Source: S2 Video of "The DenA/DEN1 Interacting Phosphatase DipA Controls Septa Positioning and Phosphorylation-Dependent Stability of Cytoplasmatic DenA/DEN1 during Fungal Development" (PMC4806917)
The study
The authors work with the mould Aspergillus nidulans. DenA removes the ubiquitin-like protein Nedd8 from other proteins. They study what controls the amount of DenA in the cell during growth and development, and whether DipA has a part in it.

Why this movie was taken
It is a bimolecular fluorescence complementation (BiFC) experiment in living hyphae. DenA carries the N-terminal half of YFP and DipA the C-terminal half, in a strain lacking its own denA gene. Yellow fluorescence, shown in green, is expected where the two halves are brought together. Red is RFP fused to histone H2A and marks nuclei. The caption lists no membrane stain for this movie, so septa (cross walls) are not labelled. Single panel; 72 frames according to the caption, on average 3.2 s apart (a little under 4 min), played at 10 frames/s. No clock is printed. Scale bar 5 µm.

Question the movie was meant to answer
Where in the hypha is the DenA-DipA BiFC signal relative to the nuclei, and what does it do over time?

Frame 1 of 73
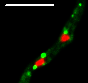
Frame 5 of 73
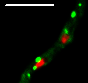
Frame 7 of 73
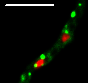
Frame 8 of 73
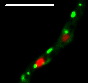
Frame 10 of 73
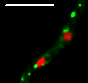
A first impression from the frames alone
Mirror-image nuclei: persistent DenA-DipA spot at each outer pole, H2A-poor zone on the facing side. Seen: each nucleus keeps a compact spot at the end facing away from the other nucleus for most of the movie. The lower nucleus's pocket lies at its opposite, inner end, and a dim H2A zone is hinted at the inner end of the upper nucleus (about frames 23-31). Late in the movie the lower chromatin tapers to a point at its spot (frames 62-73). Established: in yeasts the nucleolus lies opposite the spindle pole body, and interphase centromeres cluster at that body. Inference: the outer spots may sit at or near the spindle pole body, and the pair may be sister nuclei still oriented from the last mitosis. The notes suggest a pole-body link for one nucleus but not the opposite-pole geometry or mirror arrangement.

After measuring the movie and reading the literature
Fungal protein spots ride nuclei's outward-facing ends
In one mould filament, both of two neighbouring nuclei carried a small DenA-DipA spot towards the end facing away from the other nucleus throughout a four-minute movie, each spot moving with its own nucleus; what structure the spot marks was not tested.

What the spot is cannot be tested here: there is no marker for the pole body or the nucleolus, and the one other movie with labelled nuclei, S1, did not repeat the pattern in its three nuclei. What follows concerns two nuclei in one hypha.

The movie shows large bodies that roam between the nuclei and small spots that stay. Both nuclei keep a small spot on the outward side in all 73 frames. The lower spot lies 5±4 degrees off the outward axis; the upper is looser, 31±10 degrees.

Each spot moves with its own nucleus. Over ten frames the correlations are 0.87 and 0.68, against at most 0.34 and 0.22 when the tracks are shifted in time. The same spots follow the other nucleus weakly (0.29 and 0.40), and a body at the top of the hypha follows neither (at most 0.24), so drift is not the reason. But a weaker spot on the lower nucleus's flank also follows it (0.55), so travelling with the nucleus is not peculiar to the outer pole.

A histone-poor shoulder lies at the inner end of the lower nucleus and, more weakly, of the upper. The dim side points away from the spot in 57 and 46 of 73 frames. A second measure agreed for the lower nucleus and failed for the upper (25/73). The lower chromatin is narrower on the spot side in 69 of 73 frames, so by this measure the taper is not a late event as first described.

A pole body with the nucleolus opposite is the most specific reading. In A. nidulans mitosis the nucleolus is left between the daughter nuclei. SepH, and NimX in G2, sit at pole bodies, and the source paper proposes NimX as a DenA kinase. A transported or overexpressed deposit lodged on the nuclear surface explains the data about as well. Sister nuclei are less likely still: one pair would face outward by chance one time in four. S3, without a nuclear marker, has two ovals with spots on the same side, not mirrored.

The paper reports complexes near nuclei and at septa, shuttling between them. In Fig 7, S6 and S7 and the passages read, it does not describe resident spots at a nuclear pole. I found no paper placing DenA or DipA at a pole body. New, on a count of two, is a small spot that stays and moves with each nucleus at its outer side.

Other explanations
1) Generic perinuclear attachment: transported cargo, or an aggregate of nitrate-promoter-driven, BiFC-locked protein, lodged on the nuclear surface. About 40%. For: the flank spot also co-moves; many similar foci; constructs driven by PniiA/PniaD; peroxisomes and Woronin bodies move bidirectionally on endosomes (PMC9882315). Against: one bright outer spot per nucleus lasting all 73 frames. Not separable from an SPB site here. 2) Geometry only: cytoplasm pooling at nuclear ends in a narrow tube, mirror by chance. About 15%. For: one pair, no mirror in S1. Against: discrete spots, own-nucleus co-motion. 3) A cortical spot with the nucleus resting on it, as one S1 spot on the membrane: about 5%. Against: the spot moves with the nucleus. 4) Imaging artefact: very unlikely; no repeated frames, and drift fails the other-nucleus and top-body controls. Bleed-through would give a nuclear shape, not a spot (inference).

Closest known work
Nearest: PMC4806917 (source, opened): near-nuclear and septal DenA-DipA complexes. Left as new: two small spots that stay and move with their own nucleus, at the outer ends. PMC3567183 (opened): DenA-GFP in nuclei and in ball-shaped structures either side of septa; no pole claim in the passages read. PMC3944740 (opened): SepH and G2 NimX at A. nidulans SPBs; same sort of site, other proteins. PMC4492595 (opened): nucleolus between daughter nuclei; same geometry, no DenA. PMC5951981 (opened): PP2A-ParA and SPB septation kinase; a phosphatase link, not DipA. PMC9882315 (opened): the rival cargo. PMC13556228 (opened): SPBs and septa as fungal MTOCs. PMC10823093: abstract only.

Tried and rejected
Upper-nucleus statistics in a check used the wrong columns; discarded and redone. Choosing the brightest peak per frame let roaming bodies replace the upper spot; replaced by nearest-neighbour tracking. Tail length did not support an upper dim zone, and skewness was small for both. The late-onset taper was not supported by half-widths: narrower at the spot in 69/73 frames throughout. S1 peak listing was noisy. Searches for DenA, DEN1 or neddylation at SPBs found nothing on point.

